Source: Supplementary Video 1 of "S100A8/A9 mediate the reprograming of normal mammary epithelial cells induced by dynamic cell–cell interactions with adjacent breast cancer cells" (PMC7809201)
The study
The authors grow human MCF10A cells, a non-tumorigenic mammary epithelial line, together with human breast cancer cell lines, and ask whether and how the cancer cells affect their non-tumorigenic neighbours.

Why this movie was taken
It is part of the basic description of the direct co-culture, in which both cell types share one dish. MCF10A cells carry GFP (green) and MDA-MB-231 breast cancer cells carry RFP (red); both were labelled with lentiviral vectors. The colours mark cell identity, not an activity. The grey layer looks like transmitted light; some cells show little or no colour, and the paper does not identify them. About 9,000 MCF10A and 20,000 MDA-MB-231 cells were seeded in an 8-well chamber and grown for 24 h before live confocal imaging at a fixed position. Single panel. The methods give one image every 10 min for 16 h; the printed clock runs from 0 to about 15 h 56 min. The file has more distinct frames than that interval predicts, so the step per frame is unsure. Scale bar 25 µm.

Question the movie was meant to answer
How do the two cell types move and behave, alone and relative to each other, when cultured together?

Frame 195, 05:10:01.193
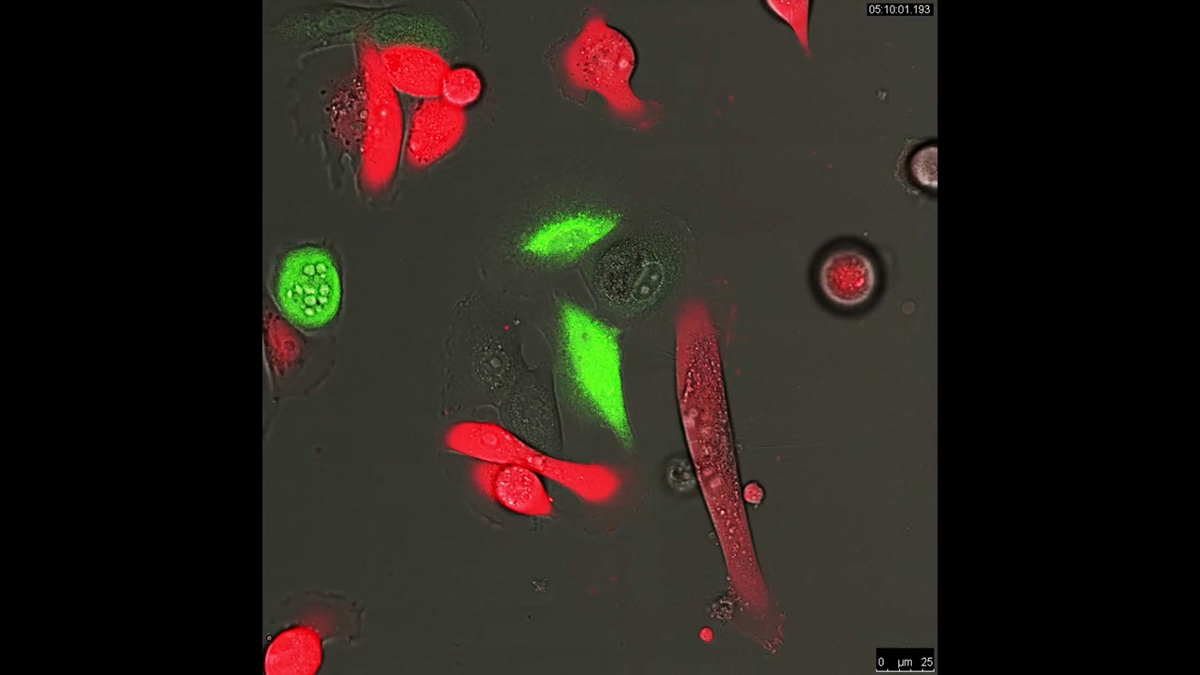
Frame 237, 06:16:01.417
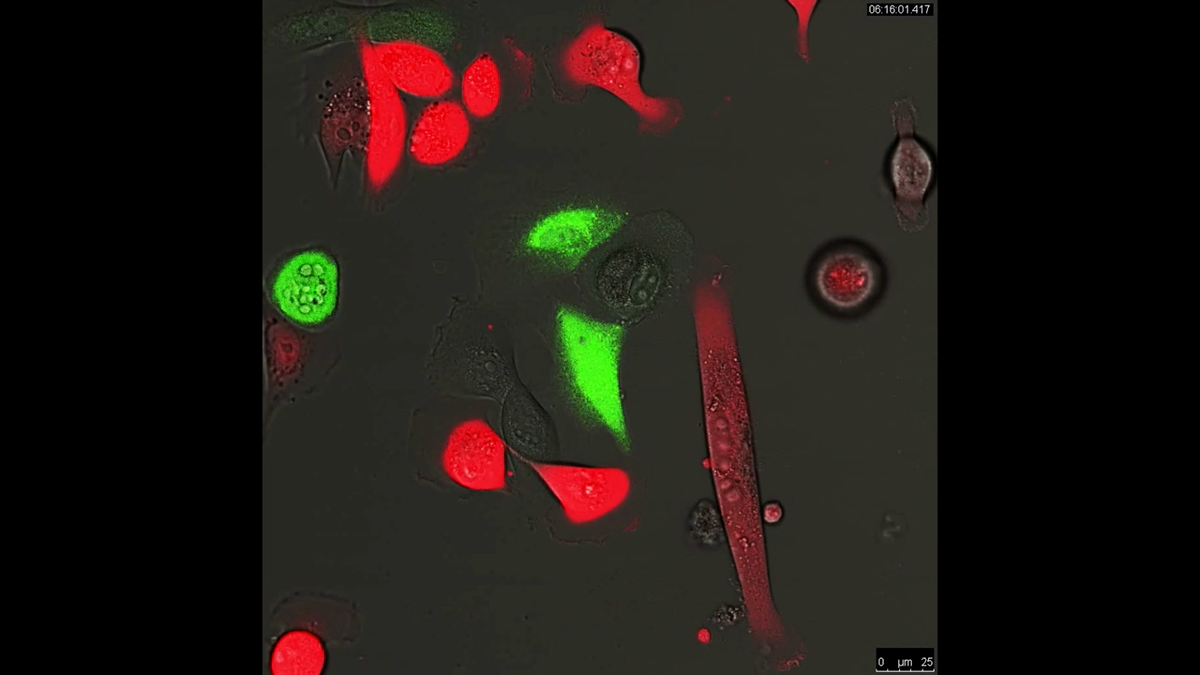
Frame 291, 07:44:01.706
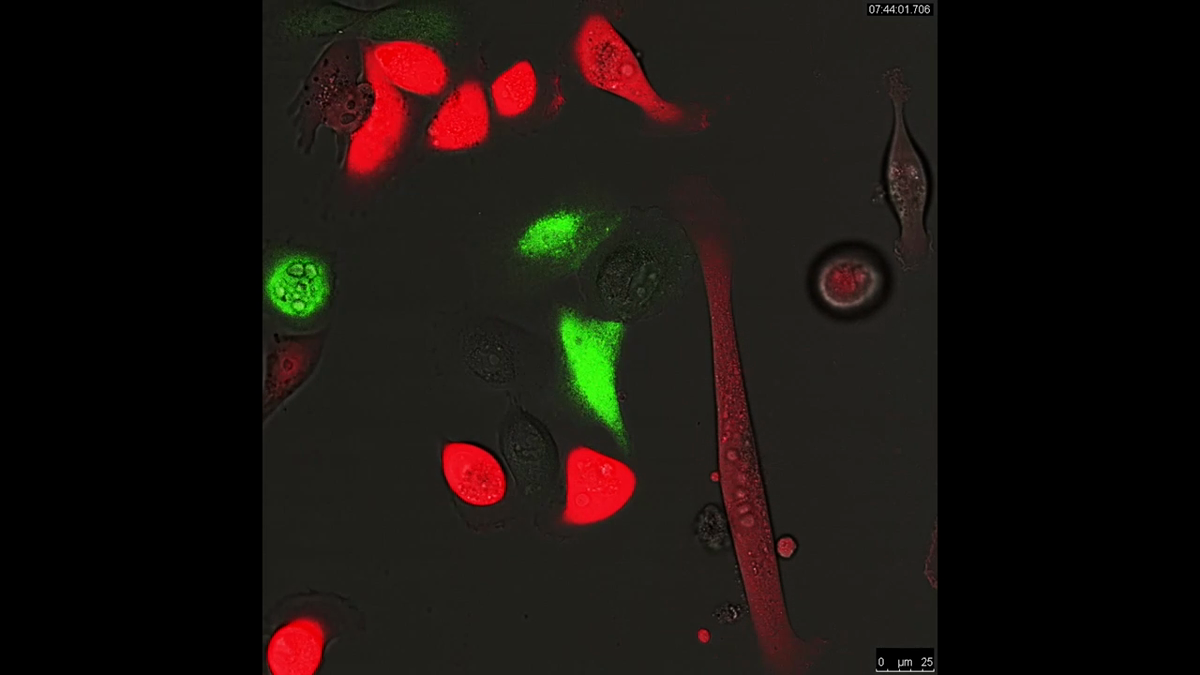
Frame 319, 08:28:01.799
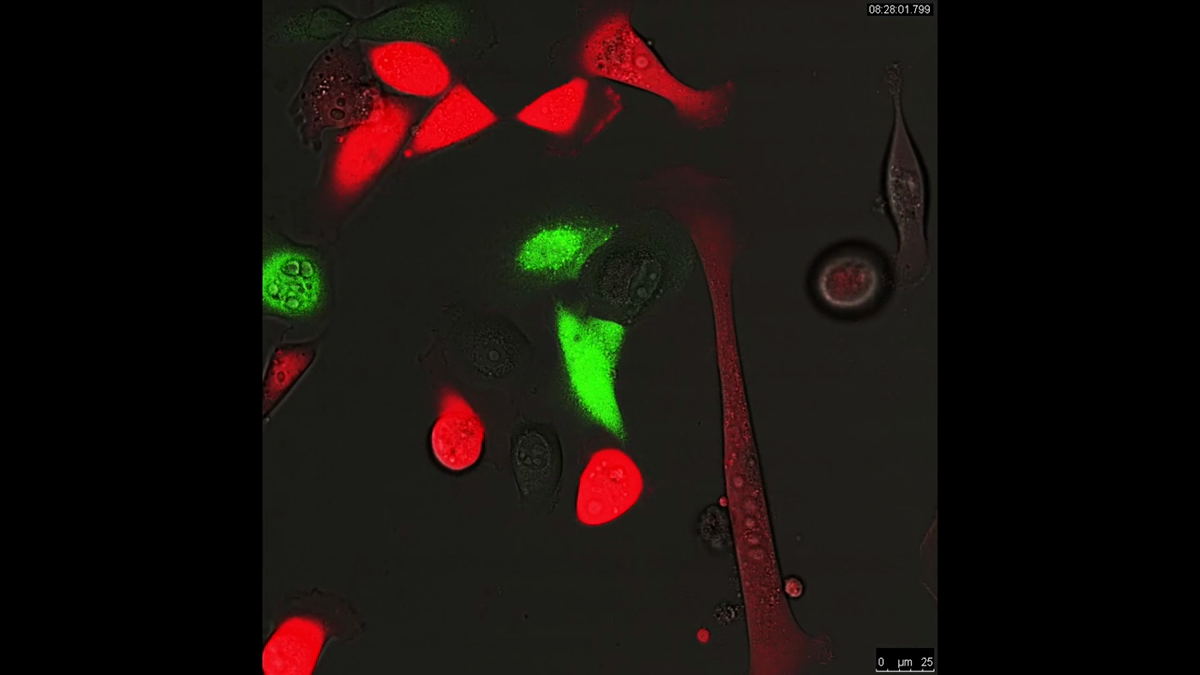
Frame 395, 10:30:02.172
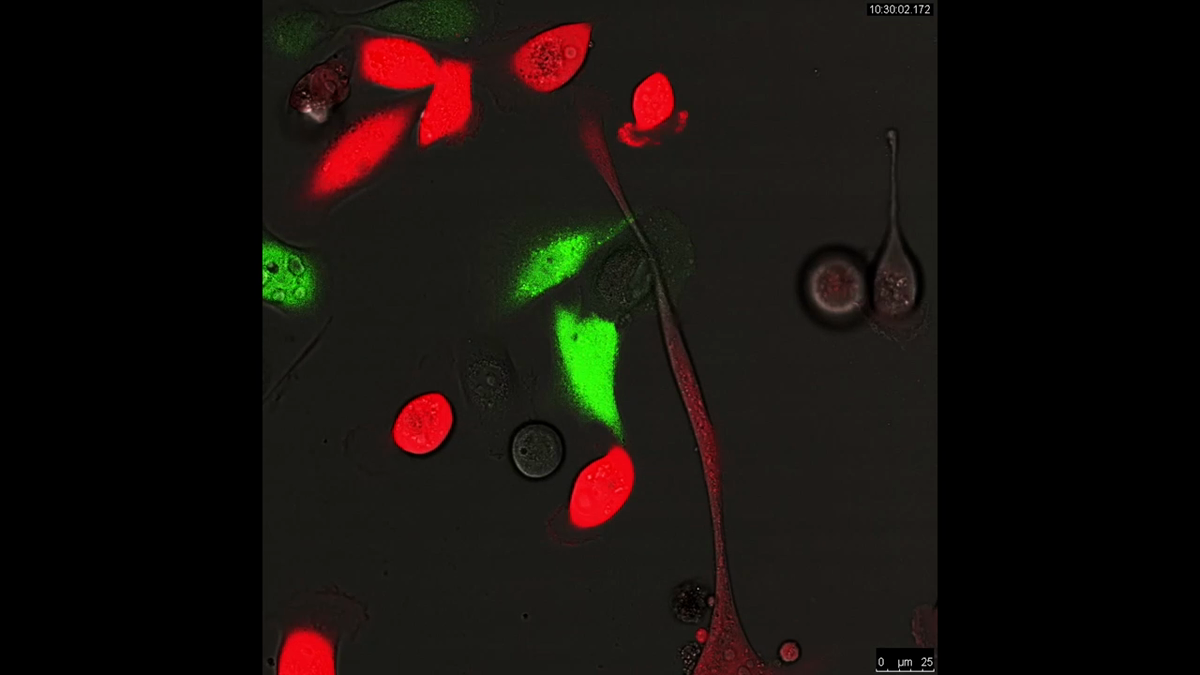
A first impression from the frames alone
A cancer cell stays round for nearly 8 h, then lobes violently and yields two bodies that both respread. The frames show collapse around 3:44, a smooth round cell from about 3:58 to 11:36, then elongation, irregular lobing and two bodies by 11:50-11:56. Both bodies respread, one from 12:30 and one from 14:38. An unlabelled cell in the same field completed cytokinesis about 30-45 min after rounding, so conditions here permit normal mitosis. Inference: prolonged mitotic delay followed by blebbing cytokinesis or slippage. A detached, non-mitotic cell that later fragmented is less likely because both products live. A second cell rounds beside it from about 10:42 and respreads without splitting, so rounding alone does not mean mitosis here.

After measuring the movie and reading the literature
Cancer cell stays round hours, then splits
One breast cancer cell pulled in and stayed a smooth ball for about seven and a half hours, then thrashed and split into two bodies that both flattened and lived, whereas the only other cancer cell watched from rounding to splitting took about an hour.

What cannot be tested comes first: there is no DNA or spindle marker, no cancer-only culture and no low-light control, so neither mitotic state nor cause can be settled here.

The observation itself stands. Duplicate frames make the step look odd, but counting distinct frames at two minutes each reproduces 12 of 12 clock anchors. One fan-shaped MDA-MB-231 cell collapses at 3:40-3:50, leaves retraction fibres, and is a ball by 3:56. Its fitted edge diameter is 22.8-23.7 um in 7 of 7 frames over seven hours, although a cruder tracker that includes halo rises from 48 to 60 px. At 11:38 it deforms, by 11:44-11:54 there are two bodies, and these respread at about 12:30 and 14:38. Round phase: about 7 h 40 min, in one cell.

A partial repeat was missed by the first reader: a second RFP cell is round from the first frame until 2:56, blebs and gives two bodies that both respread. Its rounding time is unknown. Video S2 gives the only other fully timed RFP division: about 50-60 min, equally violent. So the long wait is seen in 1 of 2 fully timed cells, while blebbing is seen in 3 of 3 RFP divisions and is ordinary here. A pale cell divided about 30 min after rounding.

I conclude that the cell truly divided (about 85%). That it was in mitosis throughout is only about 45% likely. At least five other RFP roundings in this movie ended without a seen division, including this same cell at time zero, and no chromatin can be seen. A loosely attached cell that rounded in interphase and divided late is nearly as likely (40%). Slippage is not supported, because two viable bodies formed.

Cause is untested. Imaging every two minutes rather than the stated ten, with blebbing and fragmenting neighbours, makes photodamage plausible, but the light-induced delays I read about are minutes up to about an hour. An influence of MCF10A cells cannot be tested, and the one-hour division in S2 argues against a general one.

The source paper does not mention division in the passages searched. Its Fig. 1b shows the cell before collapse and Fig. 1a the respread products, captioned for contact; legends are silent, and the supplementary images could not be seen. Long mitosis followed by division is known with a Wee1 inhibitor in HeLa. What is left is one unmarked case of a known kind.

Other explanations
1. Loosely attached interphase or G2 cell that rounded for non-mitotic reasons and entered mitosis late (about 40%), nearly as likely as mitosis throughout. For: at least 5 non-dividing roundings, including this cell at 0:00; product 2 sits round for almost 3 h. Against: retraction fibres, sphere of mitotic-like size.
2. Cytofission of a multinucleate or slipped cell without a spindle (about 9%). For: irregular lobing, nuclei unseen. Against: form matches the other two RFP divisions.
3. Two stacked or engulfed cells separating (about 3%). Against: one flat cell with one apparent nuclear region before collapse.
4. Apoptotic fragmentation (about 2%). Against: both bodies respread.
5. Time-base, splice or focus artefact (about 1%). Against: 12 of 12 clock anchors and continuous visual tracking; focus affects only red level.

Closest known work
Nearest: PMC5650293 (opened, passages read): Wee1 inhibition holds HeLa cells in mitosis (median 203 vs 60 min) and 26 of 38 still complete it. Same: long arrest, then division. Differs: drug, HeLa, marked chromatin. What is left as new: one unmarked, undrugged MDA-MB-231 cell with a longer round phase, whose mitotic state is unproven.
PMC10620154 (passages read): strong light prolongs RPE1 mitosis (means about 20 to 29 min); same idea, far smaller delay.
PMC12738901 (passages read): light raises rounding-to-division time from 30 to over 55 min and increases arrested round cells; same readout, smaller delay.
PMC12191188 (passages read): mesenchymal stem cells complete cytokinesis in suspension and daughters part on re-adhesion; bears on rival 1.
PMC13360948 (passages read): spindle defects in MDA-MB-231; no single-cell mitotic times in the passages.
PMC8068389 and PMC4221723: search abstracts only, not opened.

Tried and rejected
Reading chromatin or a nuclear outline during the round phase: granules only. Daughter size and red-content ratio: focus and height differ, radial fits failed on product 1 and the S2 cell. Footprint tracking: lost after 7:04. Dark-ring diameter (48 to 60 px): includes part of the halo and moves with focus, so not taken as growth, though it does not confirm constancy. Violent lobing as a sign of abnormality: rejected, as 3 of 3 RFP divisions show it.

